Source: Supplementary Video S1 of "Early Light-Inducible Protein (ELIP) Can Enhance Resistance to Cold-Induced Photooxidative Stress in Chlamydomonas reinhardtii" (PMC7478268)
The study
The authors examine ELIP3, a member of the light-harvesting-complex-like protein family, in the unicellular green alga Chlamydomonas reinhardtii. They compare wild type (CC-125) with ELIP3 overexpression and RNAi knockdown strains under cold, light and oxidative stress.

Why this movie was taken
It is part of the comparison of swimming behaviour between strains. By its number it should show the knockdown strain RNAi 92; a companion video shows the overexpression strain. Cells were exposed to unidirectional light, 50 µmol photons per m² per s, at 23°C. Single panel, apparently ordinary light microscopy, with no fluorescent marker described. The text "Light →" is absent from the first frame and present at lower left in the last; whether the arrow marks the direction in which light travels or the side of the lamp is not stated. Frame interval, total duration and scale are not given.

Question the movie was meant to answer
Do the cells move in any preferred direction relative to the light, and if so, which?

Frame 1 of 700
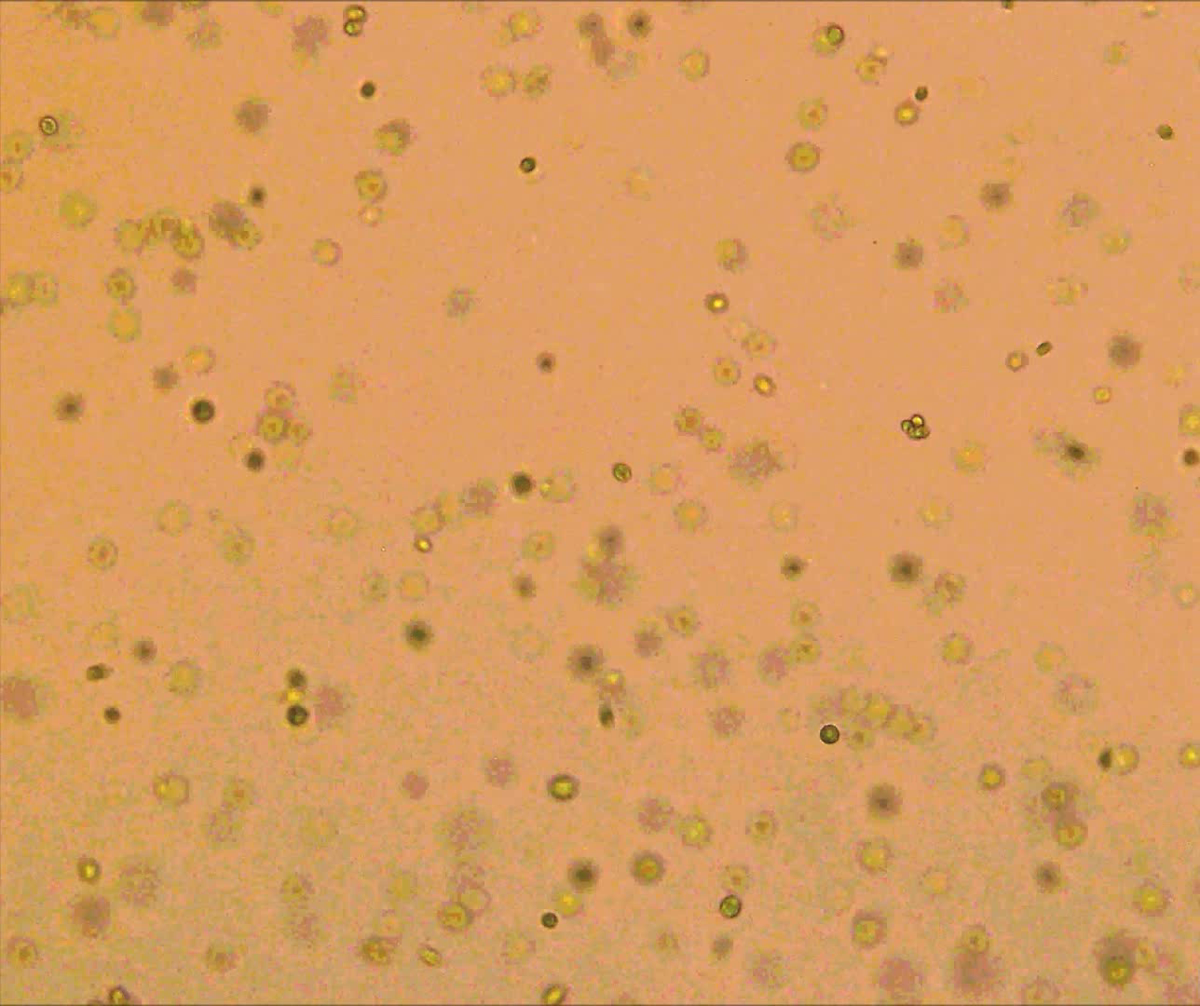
These are single cells of *Chlamydomonas reinhardtii*, probably the ELIP3 knockdown RNAi 92, spread through a layer several cell diameters deep. Sharp cells lie near the focal plane; the pale rings and dark, blurred discs are cells above or below it. Their natural pigment and refraction make the contrast, and flagella and eyespots are not resolved.

From other work, each cell swims by beating two anterior flagella and rotates as it advances, so its eyespot scans the surroundings. Channelrhodopsins beneath the eyespot's reflective carotenoid layers convert the changing light into depolarisation and calcium entry. The two flagella then respond unequally, steering the cell toward or away from the source. The sign of this response depends on light intensity, photosynthesis and redox state; in other experiments, reactive oxygen species favoured swimming toward light and their scavengers swimming away [PMC8309459]. Knocking down ELIP3, a relative of light-harvesting proteins implicated in photoprotection, could therefore shift the choice through chloroplast redox balance, though that link is my guess.

At this moment, cells occupy the whole field without a dense band at either side, mostly singly, with a few touching groups, including a tight cluster that may be unseparated daughters or adhering cells. No light label is present, but one still cannot reveal motility, heading or whether the stimulus has begun.

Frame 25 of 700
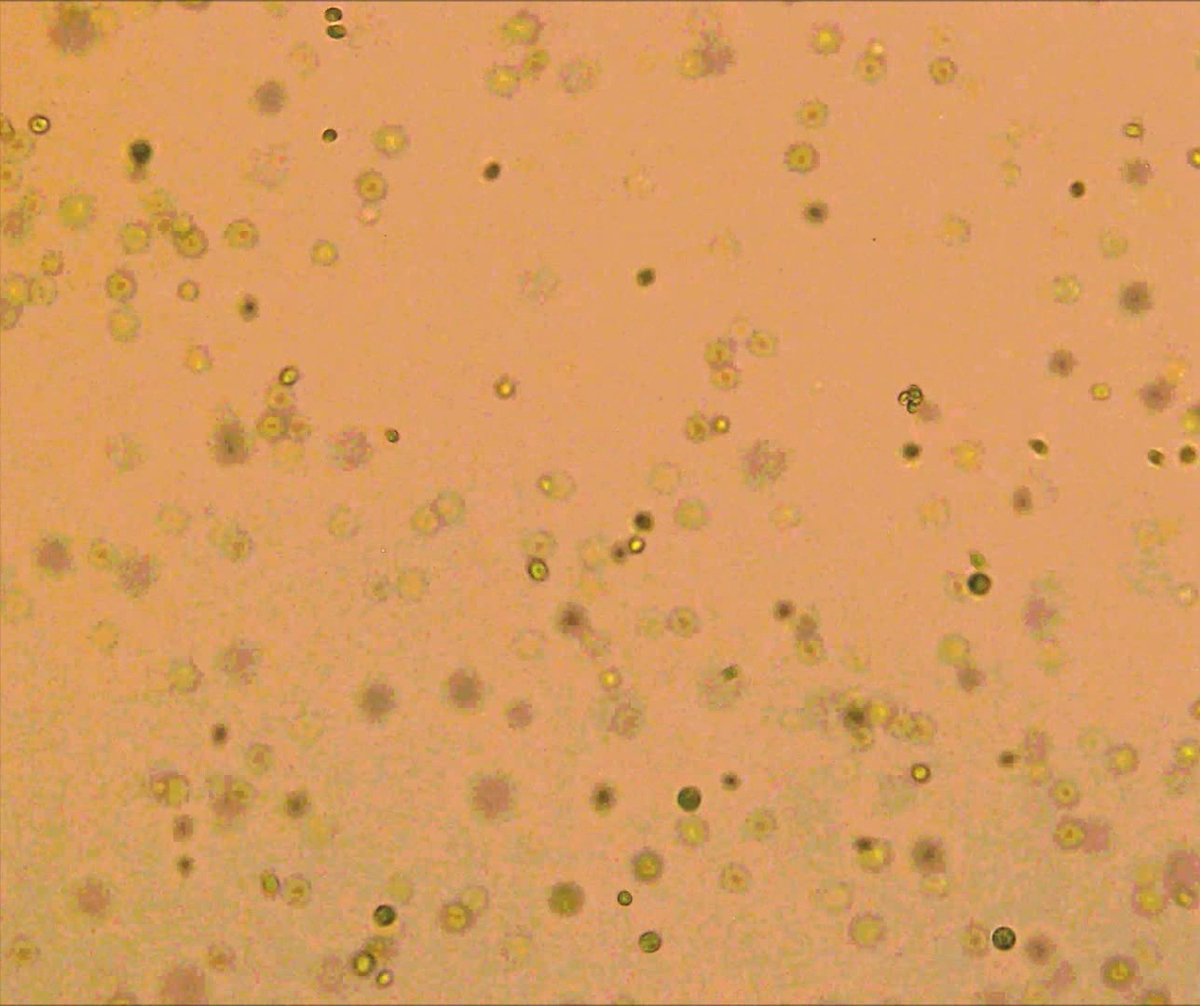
Part of the population is swimming, but with no shared heading yet. Two neighbouring cells that start almost touching separate, one travelling toward the right side of the field and the other leftward and upward. Elsewhere, individuals also cross in different directions, some along bent paths. Because neighbours diverge while others stay put, bulk flow cannot explain this; flagellar propulsion is the likely cause, with small imbalances between the two flagella probably bending the paths. Several swimmers blur or sharpen as they go, so they are also moving in depth.

Many pale, ring-like cells hold their positions throughout. They are probably settled on or stuck to a chamber surface, so only part of this population is free to swim. The tight cluster shifts slightly and changes orientation as a unit, so its cells are probably physically joined.

No side gains an obvious excess of cells and no light label has appeared. This looks like undirected swimming, perhaps before stimulation, though a weak bias could escape so short an interval.

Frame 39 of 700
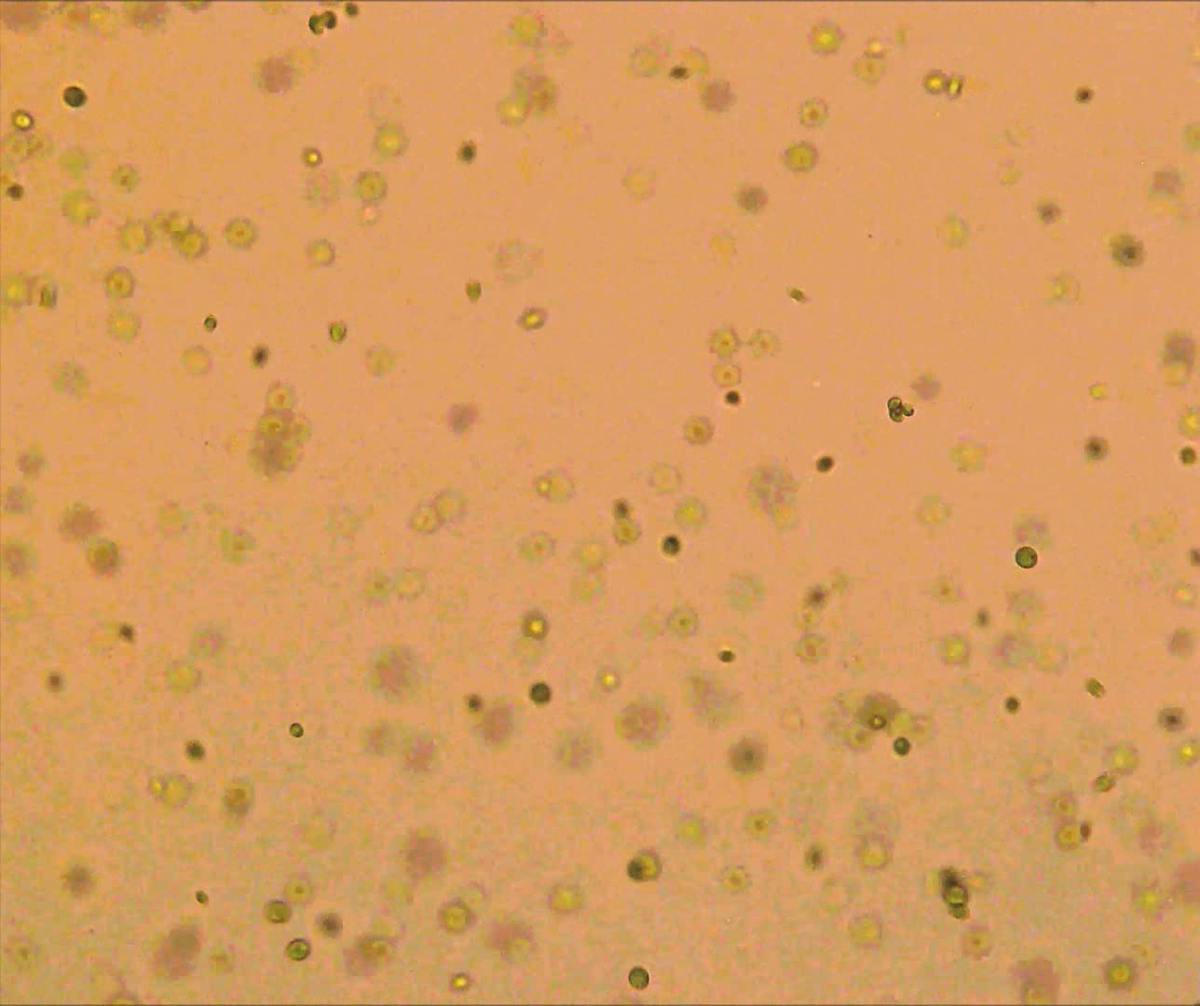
The swimmers still head in different directions, with no side favoured. Several cells in the upper half, on the right and near the lower edge move left, some also rising, and these make some of the longest paths. Others, near the centre and below it, travel right. Of 49 paths long enough to judge, 27 gain ground to the right and 22 to the left, which is what unsteered swimming would give, and no light label is present. Settled cells between them barely move, which again argues against bulk flow.

Individual paths are fairly straight over this interval, probably because the two flagella beat in near balance. Swimmers all seem to jump ahead at the same moment midway, more likely uneven frame timing than a shared burst of flagellar activity, since such jumps recur at regular steps. One central cell changes from a dark disc to a bright-centred ring as it swims left, consistent with travel in depth.

The tight cluster turns and shifts slightly without separating, and a touching pair near the upper edge also rotates together, as attached cells would.

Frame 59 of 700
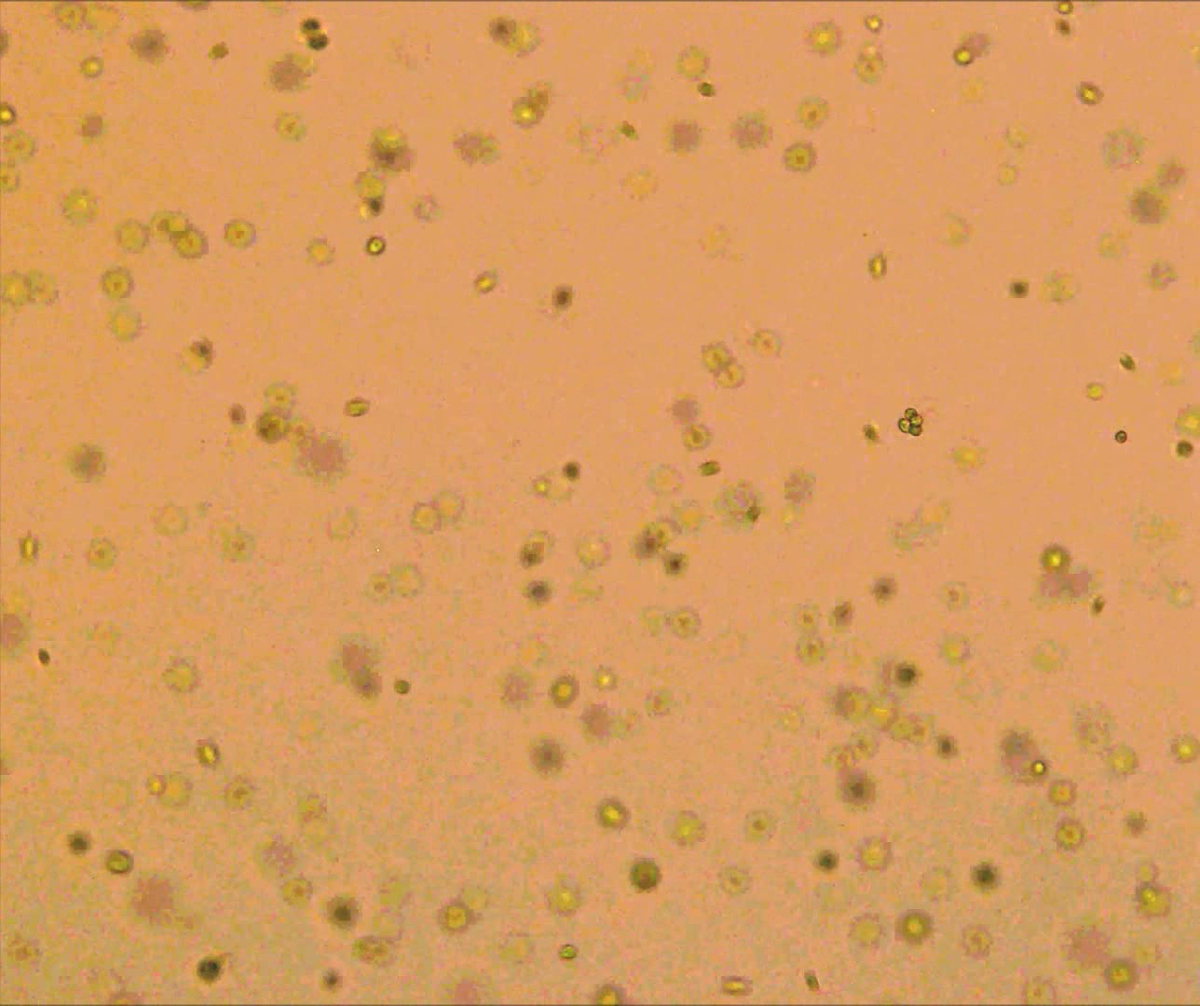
The swimmers still choose individual headings, and no population response has appeared. One cell near the lower edge and another right of centre travel steadily left. Below the centre, a swimmer instead heads downward and rightward, turning from a dark disc into a bright-centred ring as it changes depth. Farther right, a cell climbs slowly. With no light label yet, this still fits unsteered swimming.

Speed also varies. Some cells cross several body lengths, while others wander: one large round cell on the right goes out and partly back, sharpening and blurring as it does. Such cells are motile but make little headway, perhaps because their flagella beat weakly or unevenly, or because they swim mostly in depth.

The tight cluster has turned to show four cells and travelled little. Four matches the product of two divisions, favouring unseparated daughters over chance adhesion, though it does not prove it.

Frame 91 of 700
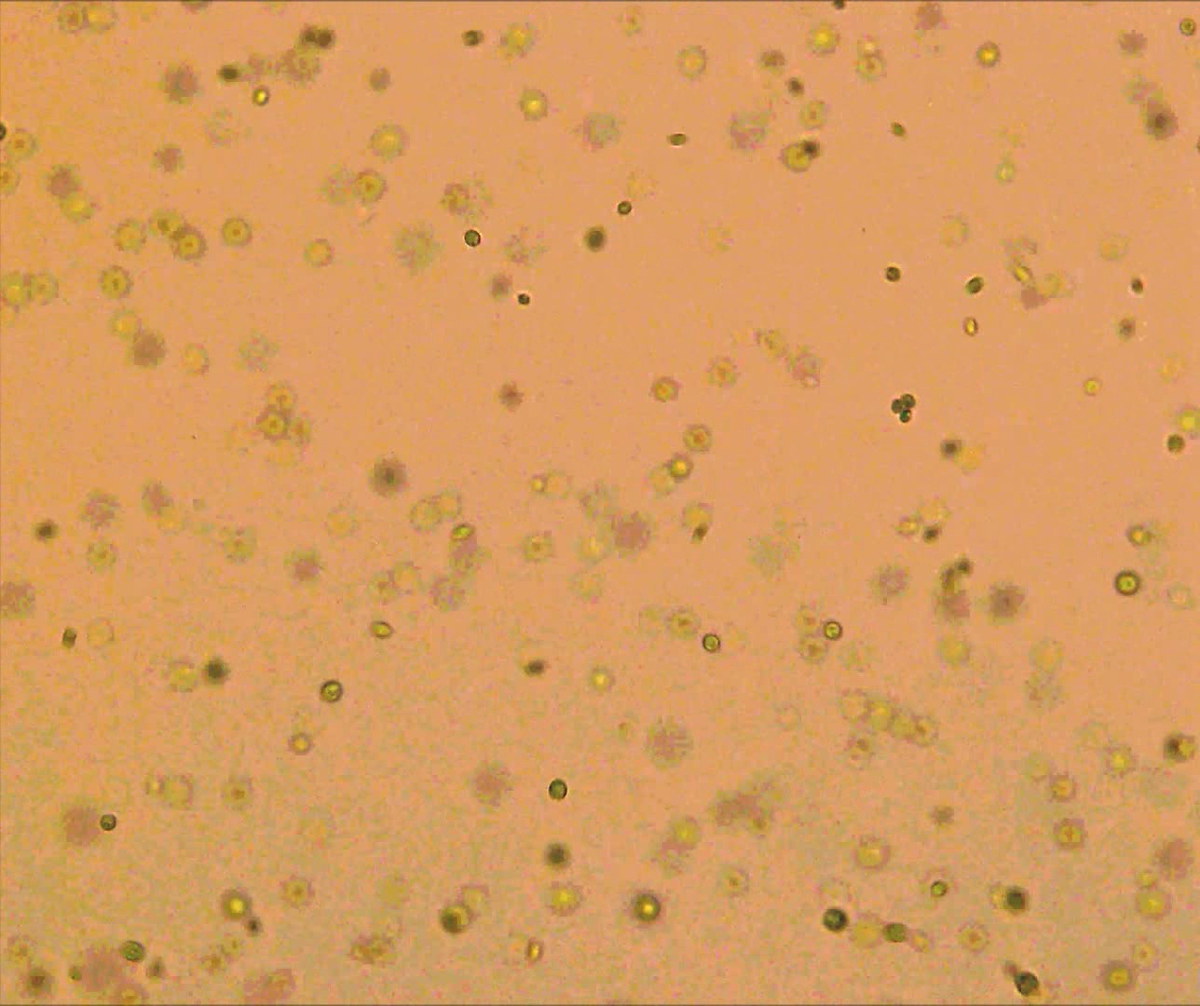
The swimmers are keeping individual courses for many body lengths, but still not a shared one, so the population shows no phototaxis yet. In the centre, one cell moves steadily downward and comes into focus, while a neighbour closer to the right rises toward the focal plane. A third cell, left of them, also descends. In the upper right, a cell crosses leftward in a shallow curve, while the larger round cell lower on that side, apparently the one I described as wandering, now makes headway to the right. Headings remain evenly split, with 31 of 63 judged paths gaining ground to the right. Each cell holding its own course is what near-balanced flagellar beating would give without a common steering signal.

The pale rings, including a row near the lower right centre, stay put among the swimmers. In other work, *Chlamydomonas* adheres to surfaces through its flagella [PMC7759384], which probably explains cells like these, though flagella are not visible here. The four-cell cluster turns and drifts only slightly, with no sign of coordinated swimming.

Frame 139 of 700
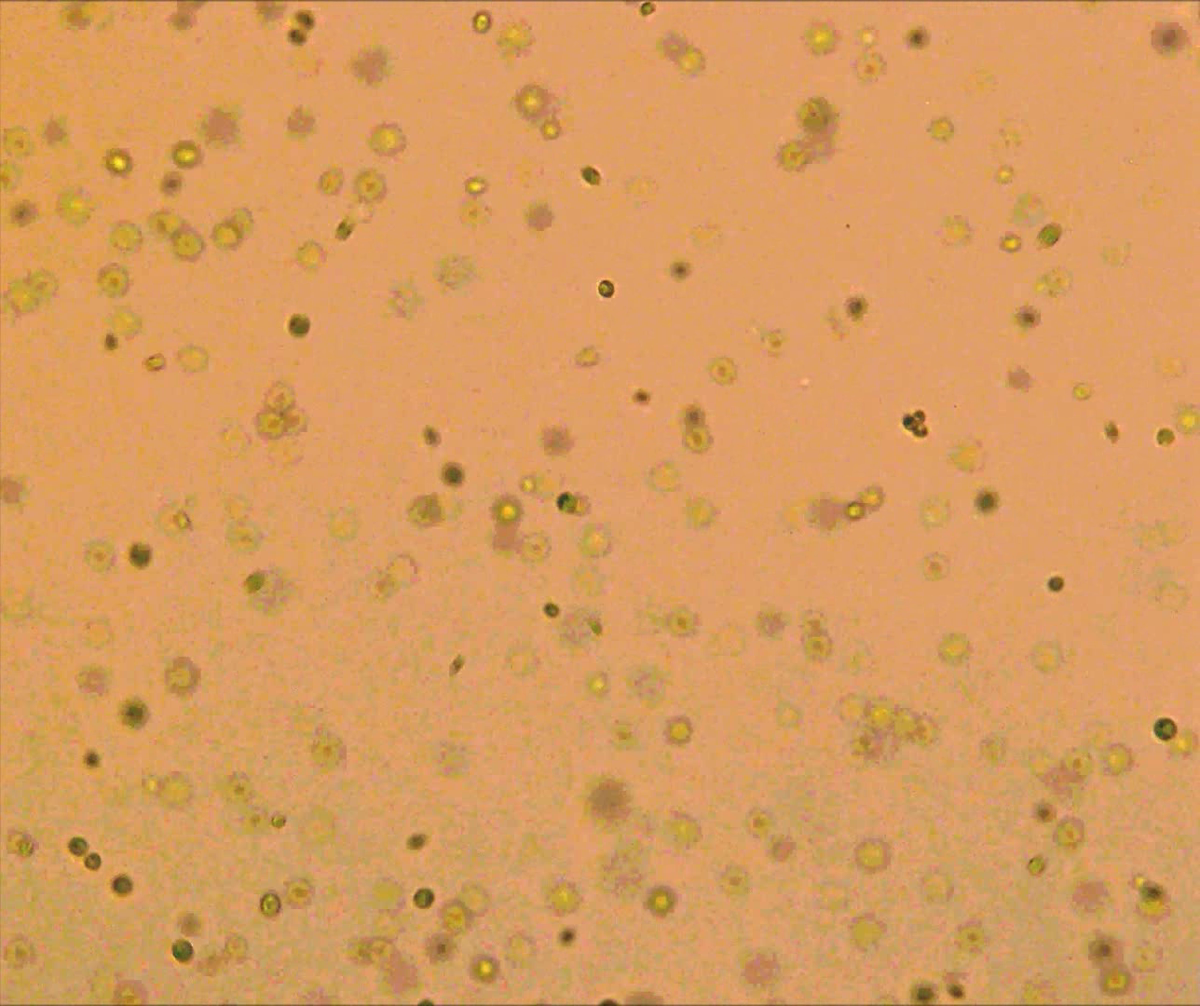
The swimmers are still steering independently, with no sign of a population response to light. Left of centre, two sharply outlined cells swim steadily toward the lower edge, both veering left. Near the left edge, another cell enters and heads right, while in the upper centre one climbs for several body lengths. Passive sinking or flow would not carry neighbours in such different directions while the settled cells stay put, so flagellar propulsion remains the best explanation. Neither side gains an evident excess of cells, and no light label has appeared.

The large round cell on the right now moves downward, then bends rightward near the end, so its course is less fixed than I suggested; a small, changing imbalance between its flagella could do this. One descending cell stays sharp while its bright interior changes shape. That is probably the cell body rotating and presenting its asymmetric chloroplast differently, although the sampling is too sparse to measure rotation. The four-cell cluster only reorients and drifts slightly.

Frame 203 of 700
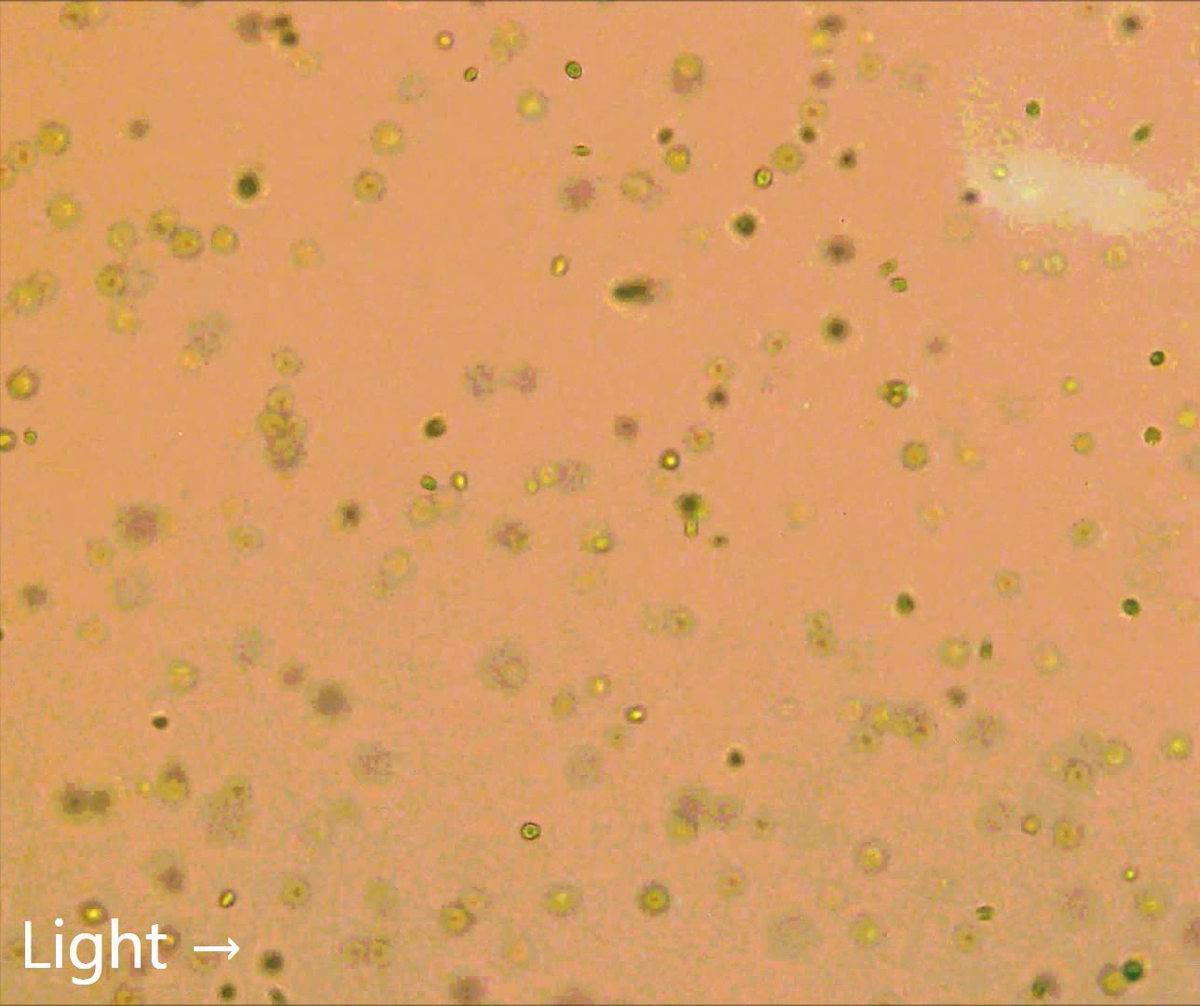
The cells have just entered the light stimulus, but they have not yet adopted a common heading. "Light →" and a bright patch in the upper right appear together at about frame 169, and the whole field brightens slightly at short wavelengths at the same moment. That fits a lamp coming on, and makes the earlier wandering a pre-stimulus baseline.

With the label present, one sharp cell below the centre that had been descending turns leftward, and a swimmer near the centre keeps moving left. Another in the upper centre instead travels right and upward. Those leftward paths could be the first phototactic steering, with eyespot signals unbalancing the two flagella, but of 88 judged paths after onset 38 still gain ground to the right, so chance remains possible. Neither side has gathered cells, and nor has the bright patch. The arrow's meaning is unstated, so "toward" or "away" cannot be assigned.

The swimmers keep their pace, about a fifth of a body length per frame, through the onset, so the light step causes no general stop. In other work, photoshock makes cells halt or back up briefly after a sudden light change [PMC8309459]; a few cells doing so could still be missed. Settled rings stay put, and the four-cell cluster drifts upward, then left, while losing focus.

